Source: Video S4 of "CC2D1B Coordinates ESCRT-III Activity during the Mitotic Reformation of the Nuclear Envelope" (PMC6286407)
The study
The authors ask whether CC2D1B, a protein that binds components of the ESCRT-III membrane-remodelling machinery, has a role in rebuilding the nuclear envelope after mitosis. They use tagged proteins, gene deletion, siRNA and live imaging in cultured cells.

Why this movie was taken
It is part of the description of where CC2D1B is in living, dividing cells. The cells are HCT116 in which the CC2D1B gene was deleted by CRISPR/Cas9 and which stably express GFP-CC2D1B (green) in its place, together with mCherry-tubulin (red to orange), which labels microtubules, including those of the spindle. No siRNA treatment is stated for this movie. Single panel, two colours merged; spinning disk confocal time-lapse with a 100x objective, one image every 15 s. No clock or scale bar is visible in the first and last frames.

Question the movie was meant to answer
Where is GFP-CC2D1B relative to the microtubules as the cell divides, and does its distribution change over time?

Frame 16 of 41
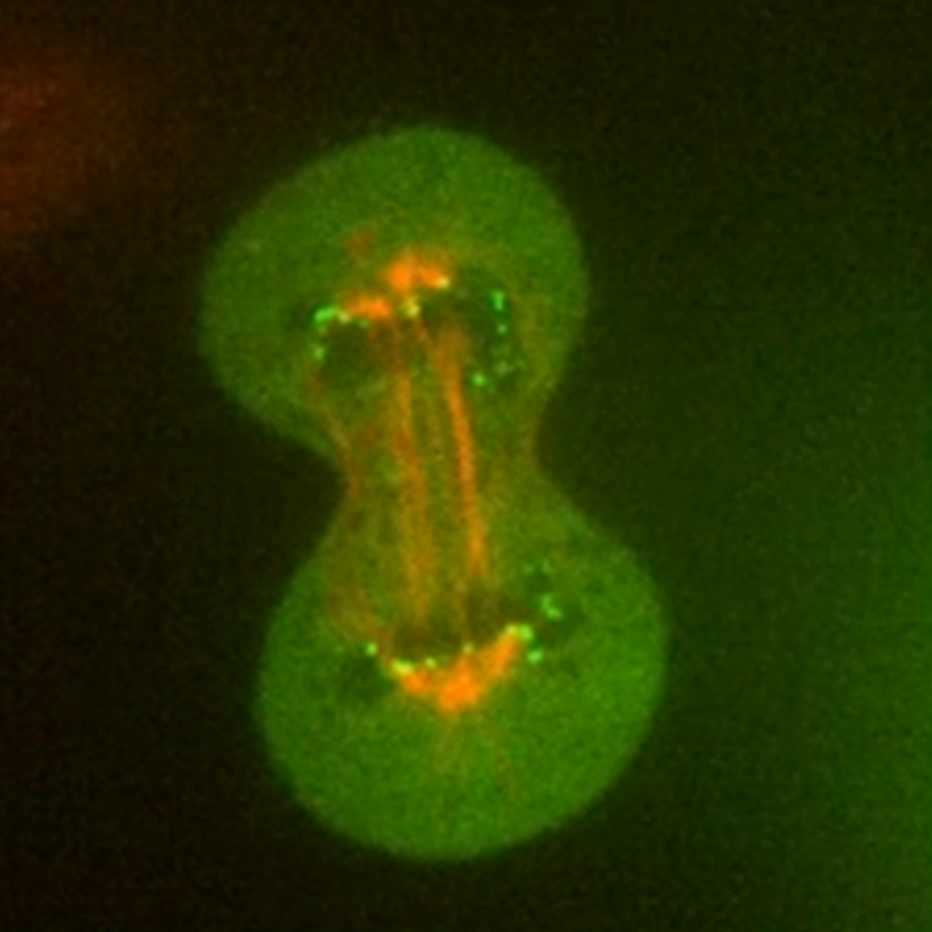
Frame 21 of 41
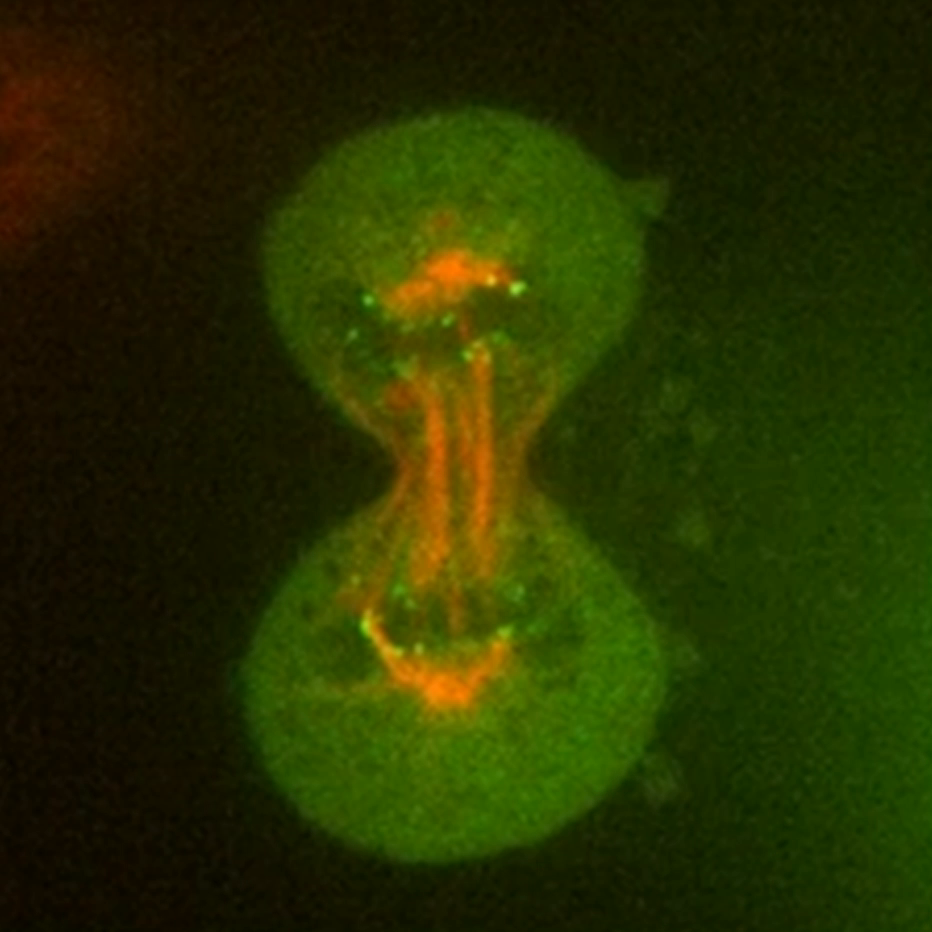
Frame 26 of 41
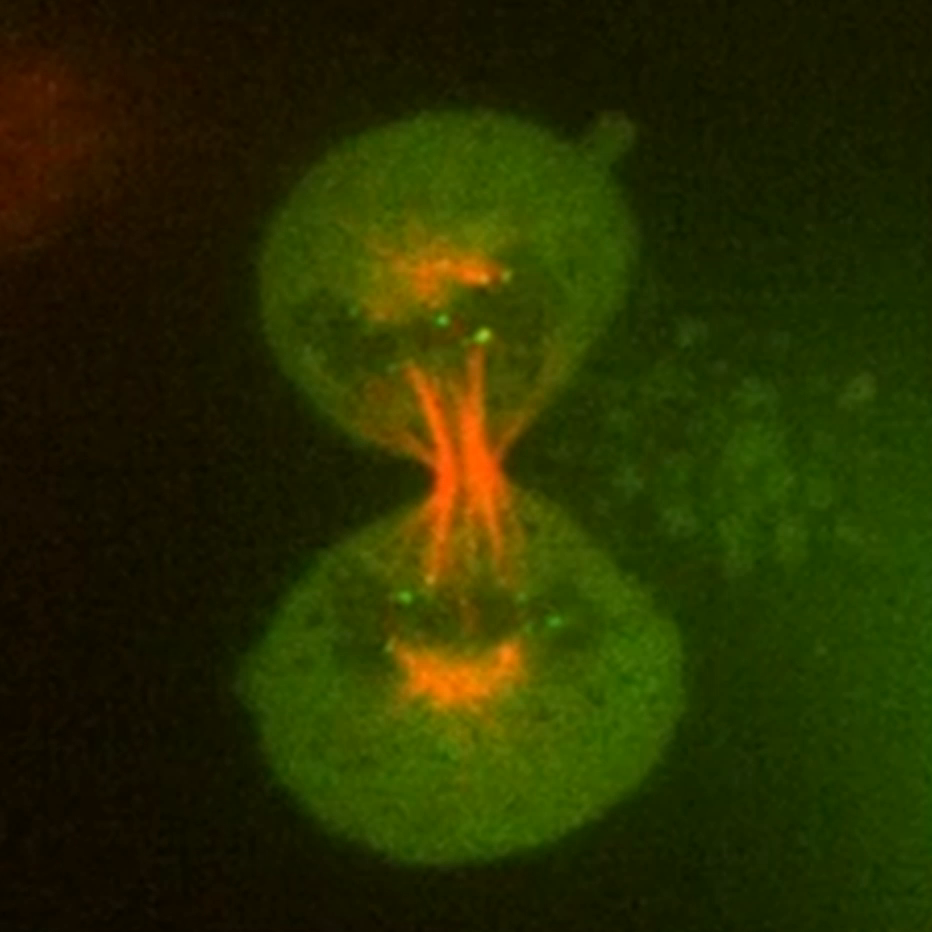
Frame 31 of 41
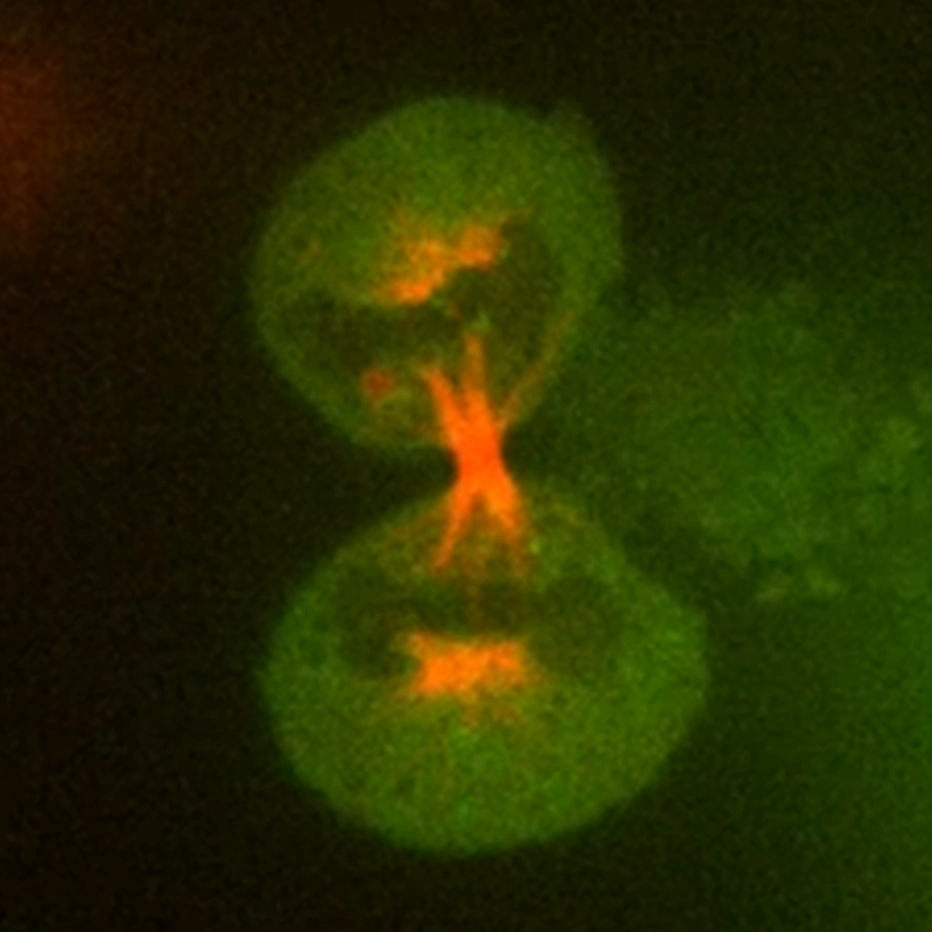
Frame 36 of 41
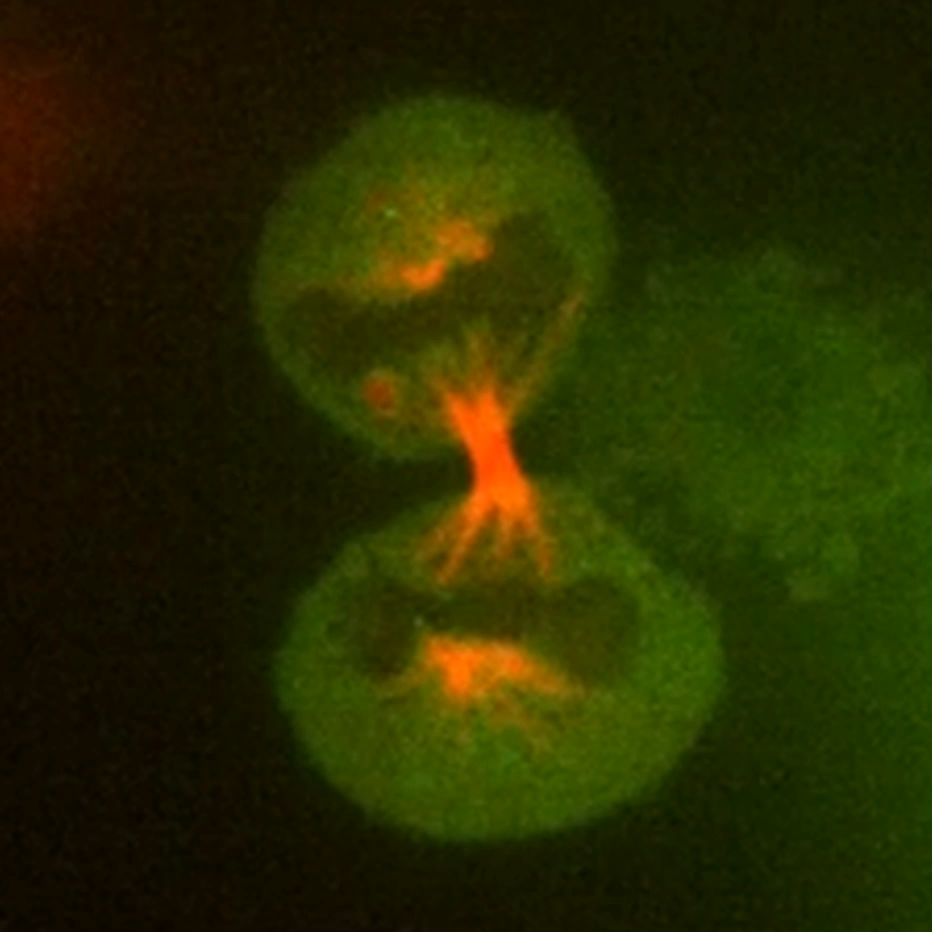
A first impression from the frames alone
CC2D1B stays for minutes at the point where a thick bundle becomes a thin tubulin remnant crossing the chromatin. Seen: from about frame 19 the thick midzone bundle ends abruptly at the inner face of the presumed chromatin, with CC2D1B dots at its tip. A thin, dim tubulin trace continues toward the cap in several frames up to about 31. The tip site is distributed dots, then a short streak (23 to 25), then one compact dot (26 to 29). It outlasts nearly every other focus in this daughter. Established: ESCRT-III recruits spastin to remove microtubules at envelope gaps. Inference: this may be one gap watched from a large CC2D1B assembly to a compact one around a narrowing channel, with lifetime set by the microtubules inside. The thick-to-thin step at the dot is the distinctive part, and tilt of the bundle could mimic it.

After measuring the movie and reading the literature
Last CC2D1B spot caps a spindle bundle
In one daughter of one filmed cell, the last spot of the membrane-repair protein CC2D1B sits for about three and a half minutes where a thick microtubule bundle meets the new nucleus and shrinks to one dot; the published figure already shows this, and two neighbouring sites with microtubules kept no such lasting spot.

As a human cell rebuilds its nucleus, the envelope closes around spindle microtubules, and ESCRT-III with spastin clears them and seals the holes (established). The first reader picked one spot of the ESCRT-III regulator CC2D1B at a thick bundle's tip and proposed a closing hole whose lifetime depends on the microtubules inside. No membrane, chromatin or depth label is present, so the hole itself cannot be tested. The part that could be tested, lifetime against microtubules, came out against the idea.

The spot is real: one site in one daughter of one cell. Foci appear at the tip of the right-hand bundle at frames 19-20, form several dots, a streak at 23-25 and a compact dot at 26-29, and are gone after 34, about 210-225 s. The signal is well above cytoplasmic noise except at frame 31. Summed green runs between 16k and 28k over frames 20-29 before a sharp drop, so gathering is plausible, but replacement of dots is not excluded.

Two parts of the description change. The site is the last to vanish but not clearly the longest lived: cap-side sites last 210-225 s with a loose link and at most tie with a tight one. And the thick-to-thin step exists in frames 10-18, before CC2D1B arrives. It probably reflects how midzone bundles end; tilt is possible, though width near the tip shows no trend. A thin trace crosses the gap and reaches background by about frame 32, but from frame 26 it lies to one side of the dot.

Both comparison sites disagree with timing by microtubules. The left bundle keeps a tip focus only in frames 19-22 while it stays bright; a weak return near noise in frames 32-34 is a caveat. In the lower daughter a thin line of tubulin crosses the chromatin for twelve frames or more with only brief CC2D1B, at frames 23 and 30. At the chosen site, levels correlate weakly (0.43, p=0.09) and changes do not. Published work also finds normal CHMP7 timing without microtubules.

The rest is ordinary. The paper says CC2D1B often marks sites of later severing, and Figure 2H enlarges this very bundle with dots, streak, single dot and fading trace. The CC2D1B window in Figure 4H matches. A worm sealing plaque that condenses as the spindle dissipates is a relative.

Other movies support parts only: a LAP2beta rim, no foci in sampled siCHMP7 frames, CHMP2A at bundle ends. What remains new is a measurement from one site.

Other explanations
1. Tilt or focal plane helps make the step (about 30%). For: one plane; step present before CC2D1B; trace not in line. Against: width 12-22 px behind the tip is 16-26 px throughout f19-34 with no trend, and the tip moves with the chromatin edge. A sharp bundle leaving the plane is not excluded.
2. Ordinary anatomy makes the step: midzone bundles are dense and few microtubules run on through the chromatin (about 60%, compatible with 1). For: step present f10-18; the bundles visible in both daughters end at the dark band (by eye). Against: later loss of the trace fits severing deepening the step.
3. Separate foci replacing one another, not one assembly compacting (about 40%). For: 15 s sampling, moves of 10-20 px per frame, tracker splits the site before f22, summed signal uneven. Against: continuous position from f22.
4. Gap size, envelope geometry or chance makes this the last focus (likely, cannot be separated with 3 sites).
5. Green focus is tubulin bleed-through (about 3%, rejected): the left bundle is brighter in red, yet green at its tip is 6-16 in f26-31.
6. Lifetime timed by microtubules in the gap (about 10%): 2 of 2 comparison sites against.

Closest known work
Nearest: PMC6286407 (opened, source), same cell and same site in Fig 2H. Left as new: only an unreplicated measurement of area and summed signal at one site, and the two comparison sites.
PMC10668030 (opened, Barger 2023, C. elegans): sealing plaque around persisting spindle microtubules 'condenses as the spindle dissipates', then disperses. Same kind of event; differs in organism, proteins (BAF-1, LEM-2) and one large meiotic hole.
PMC8324300 (opened, Gatta 2021, human cells): CHMP7 assembles and disassembles at the envelope with normal kinetics in nocodazole, which agrees that microtubules need not set timing; CHMP7, not CC2D1B.
PMC7289584, PMC12607486 (opened, reviews): sealing of the core region coupled to local severing by spastin. PMC5069351 (opened): CHMP7 membrane binding; nothing on single sites.
Vietri 2015, Olmos 2015 and von Appen 2020 are cited there; none was opened.

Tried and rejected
Frozen or spliced frames: none. Saturation: red saturates in 17 to about 3,100 px per frame, located at cap and midbody by eye, not at the tip or gap; green never. Whole-frame green falls 65 to 41, so late weakening is partly bleaching, but the f29-31 drop is too fast for that. Remnant against focus, levels and differences: no clear link, n=16 trending frames of one site. Tip width for defocus: no trend near the tip; the wider values farther back (up to 54 px) are bundles merging. Longest-lived focus: not supported, but depends on link distance. Bleed-through as source of the focus: rejected. Limits: 0.45 green subtraction is approximate; the remnant window takes row maxima, with a positive floor of about 6-13; displayed, compressed RGB; one plane. Not run: compaction at other sites with bleaching correction, and the same tip measurement in mmc17; the call limit was nearly reached.

